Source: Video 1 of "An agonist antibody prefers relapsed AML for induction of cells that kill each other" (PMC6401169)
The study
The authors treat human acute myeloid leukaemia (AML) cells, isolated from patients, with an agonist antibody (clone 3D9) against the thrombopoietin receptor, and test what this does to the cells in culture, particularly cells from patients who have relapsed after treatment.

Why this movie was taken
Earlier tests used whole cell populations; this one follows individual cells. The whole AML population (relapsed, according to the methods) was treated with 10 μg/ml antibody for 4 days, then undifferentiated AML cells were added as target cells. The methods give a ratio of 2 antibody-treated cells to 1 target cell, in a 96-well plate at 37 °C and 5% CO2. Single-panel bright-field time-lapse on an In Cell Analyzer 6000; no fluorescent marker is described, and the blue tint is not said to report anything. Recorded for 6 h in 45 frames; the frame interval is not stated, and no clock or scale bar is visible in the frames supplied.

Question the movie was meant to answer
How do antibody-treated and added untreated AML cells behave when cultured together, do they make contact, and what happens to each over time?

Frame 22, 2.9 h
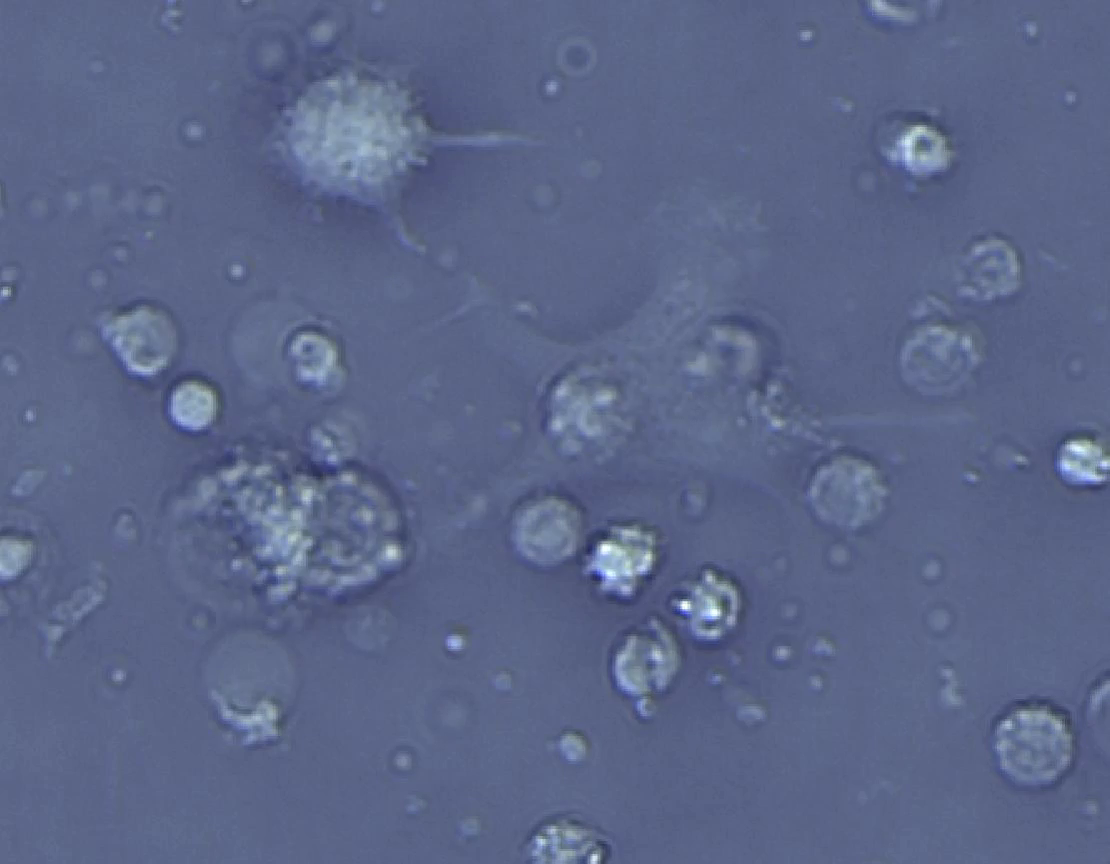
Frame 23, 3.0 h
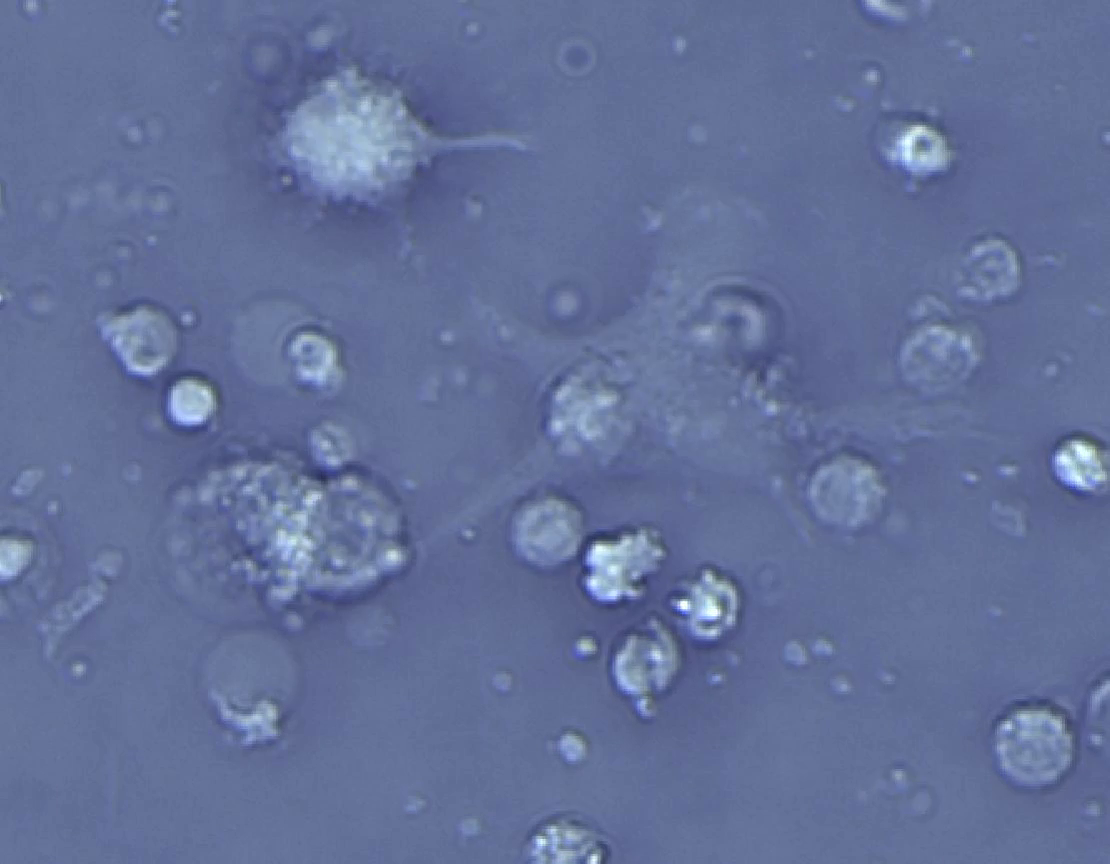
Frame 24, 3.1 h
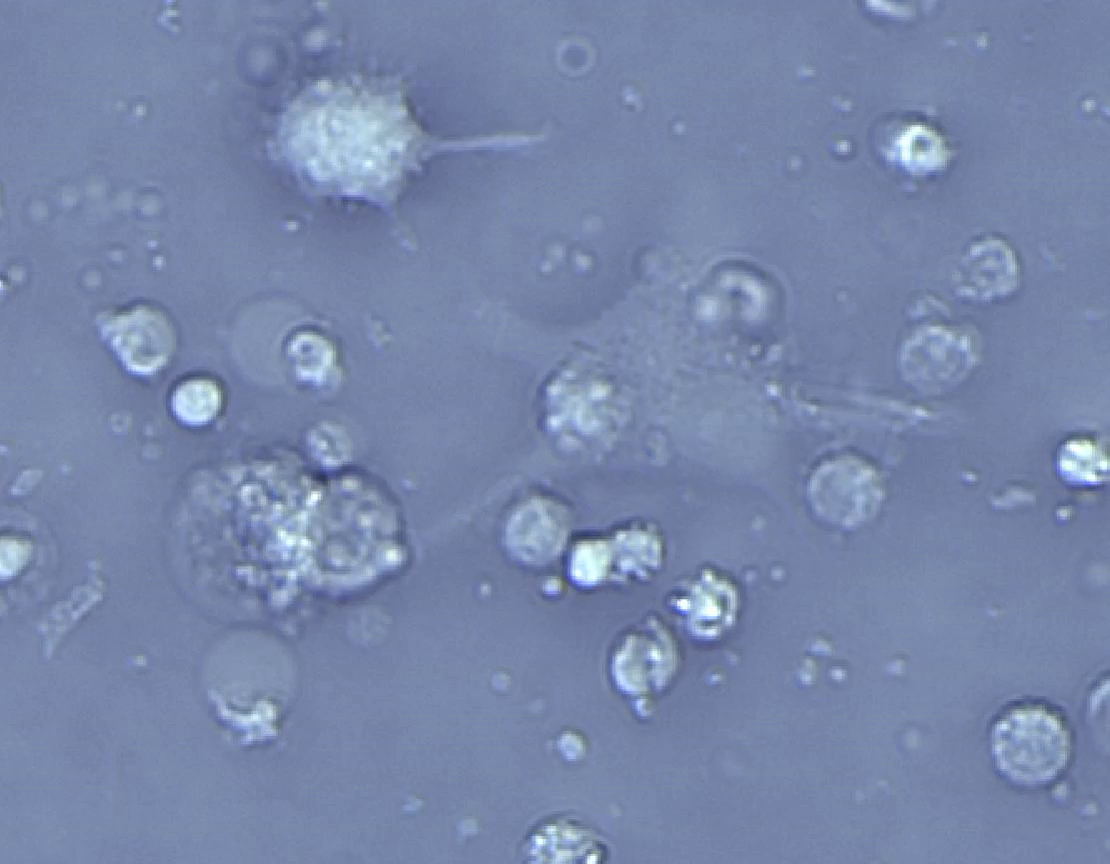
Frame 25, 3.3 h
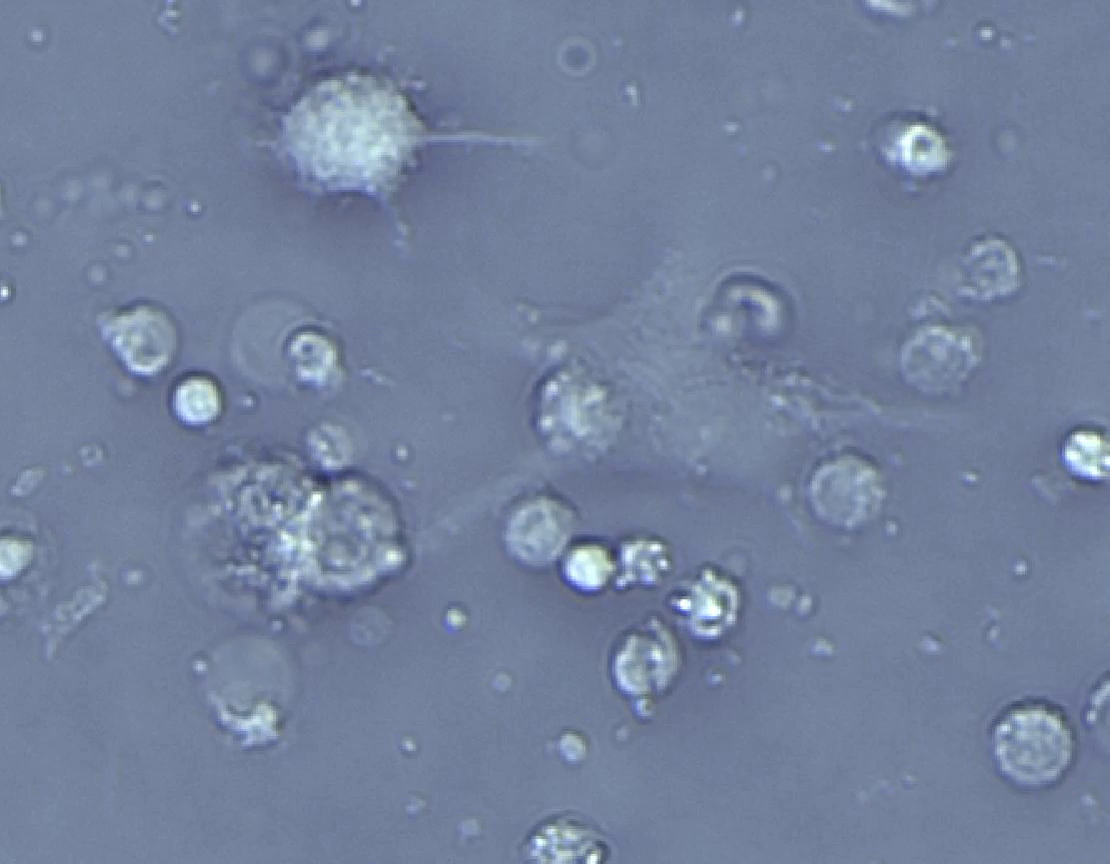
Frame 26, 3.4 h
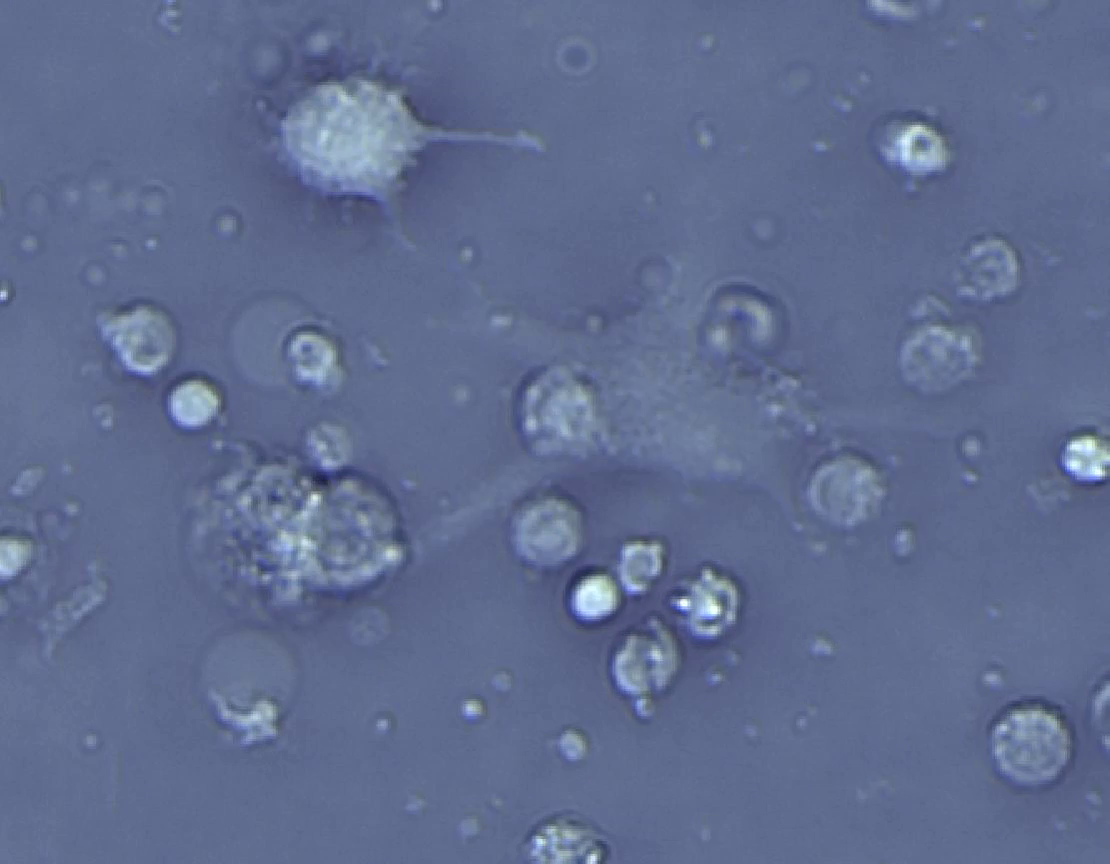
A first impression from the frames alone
Collapse exposes two unlike lobes, one holding a round nucleus-like or cell-like body: possible cell-in-cell or cell pair. Seen: at 2.5 h the cell is compact, refractile and has a single outline. By 2.7 h it is a granular mass that already contains a smooth, closed ring on the side facing the spread cell. The other lobe spreads loosely until about 3.5 h, then pulls its granules back in by 4.1 h. The ringed lobe keeps its border throughout, and from about 4.5 h it shows a sharply bounded inner round body. Known: plain lysis does not usually recompact scattered granules, and violent blebbing can retract. Inference: the ringed lobe could be the exposed nucleus with its cytoplasm, a large resealed bleb, or a second cell that lay hidden under or inside the thick cell. A hidden or engulfed target would be a contact that bright field could not show beforehand, and it would change who is counted as killer and who as victim.

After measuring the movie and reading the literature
Burst leukaemia cell regathers into two unlike lobes
In one movie, one leukaemia cell described as exploding left two unlike halves that drew back together over about an hour and a half; the round body in one half is more likely its own nucleus than a hidden second cell, but nothing in the movie can settle that.

The decisive test, a nuclear and membrane stain before and after collapse, does not exist for this movie, and the event was seen in one cell of one movie. Whether the round inner body is a nucleus or a second cell therefore stays open.

At the left of the field sits a thick, bright, polygonal leukaemia cell held by thin filaments. The authors use its collapse as their example of 'explosive rupture' of a captured target. The first reader noticed two unlike lobes in the remains, one with a round inner body, and asked whether a second cell had been hidden there.

The lobes are real. Before collapse the cell shrinks slightly and rounds up. Between frames 20 and 21, about 8 minutes, its bright contrast roughly halves, and a granular left part and a rimmed right part appear. An untouched thick cell does not change.

The left part spreads and then regathers: the textured area of the remains falls by about 30% by frame 34 and then levels off. A faint envelope around the scattered granules suggests a giant bleb, but its edge is weak and was missed in one of six frames. One small cell in the same field also forms a smooth and a granular lobe that rejoin before it becomes a ghost. That comparison is by eye; measuring its area failed.

The right lobe and its inner body can be followed without a break from frame 45 back to frame 22, but not to frame 21. This corrects both the first reader, who put the same ring in frame 21, and my own first argument, which treated slow sharpening as evidence against a hidden cell. Continuity from frame 22 fits a nucleus or a second cell equally.

I still favour the cell's own nucleus, at about 68%, because treated cells have large nuclei, one must lie somewhere in the remains, no cell was seen to enter, and nuclear markers are known to stay in lysed macrophages. Against this, the body is as large as a small cell, and AML blasts can engulf each other, though rarely. Intact thick cells hide their interior, so the absence of a ring beforehand proves little.

The paper pictures the moment of collapse but, in the text read, describes neither the lasting inner body nor the regathering. What remains new is descriptive and n = 1: in this cell, 'explosive rupture' fits the first frames better than the following two hours. Cause and mode of death were not tested. Video-2 offers no comparable cell.

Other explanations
1. A second cell inside or under the thick cell (about 17%). For: distinct object from f22, size like a small cell, sharp late border, and AML blasts can engulf other blasts. Against: no outline in f1-20 (weak test); no entry event; no single match of the inner body back to f21 or earlier (0.16 at f21), which equally fails for a nucleus.

2. A large resealed bleb, vacuole or swollen compartment (about 13%). For: a pale disc (about x=365, y=630) appears at f21 and persists to f45, so vesicles do appear on collapse. Against: the lobe has coarse bright granules and a thick rim, unlike the smooth pale ghosts here.

3. Focus or refraction artefact (about 2%). Against: stable controls across f20-21 and continuity over 24 frames. Lens effects may still shape the apparent ring.

Apoptotic blebbing, pyroptosis, necroptosis and perforin lysis cannot be separated in bright field.

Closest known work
Nearest: PMC6401169 (opened; source): same cell, collapse stated and pictured. Left as new: only a description, in one cell, of the later regathering and of the lasting inner body.

PMC10611922 (passages opened): nuclear, mitochondrial and lysosomal markers stay in pyroptotic RAW macrophage corpses while cytosolic protein leaves. Same: a corpse that keeps its nucleus. Differs: mouse cells, biochemical readout, known death type.

PMC5752838 (passages opened): review; reversible blebbing, bleb expansion and retraction, explosion-like rupture versus flattening. No two-lobed regathering in AML in the passages read.

PMC9175721 (opened): AML blasts engulfing blasts in one patient, called rare; fixed marrow, no collapse.

PMC3824662 (passages opened): killer cells inside tumour cells die, or kill the host when not fully enclosed; the inner cell is labelled there.

PMC4632591, PMC6414319 (abstract openings only): bleb retraction; apoptotic versus dynamic blebbing.

Nine searches of titles and abstracts surfaced no report of this exact sequence.

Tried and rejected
Withdrawn: my argument that poor early template matches speak against a second cell. Frame-to-frame tracking shows continuity from f22, so the low early scores reflect deformation. A local-SD mask for size before collapse followed the dark halo, replaced by a brightness threshold. Radial profiles were uninformative for the non-round lobe. The texture envelope is dilated by smoothing and its right edge jumps in some frames, so only its trend is used. The pre-collapse ring search has no positive control. Automatic left-envelope edges are weak and missed f25; texture-onset positions were too noisy to use. The area of the small comparison cell could not be measured: masks merged with neighbours. One round neighbour used as control itself dips to 0.54-0.77 at f25-26. Video-2 gave no eligible cell.

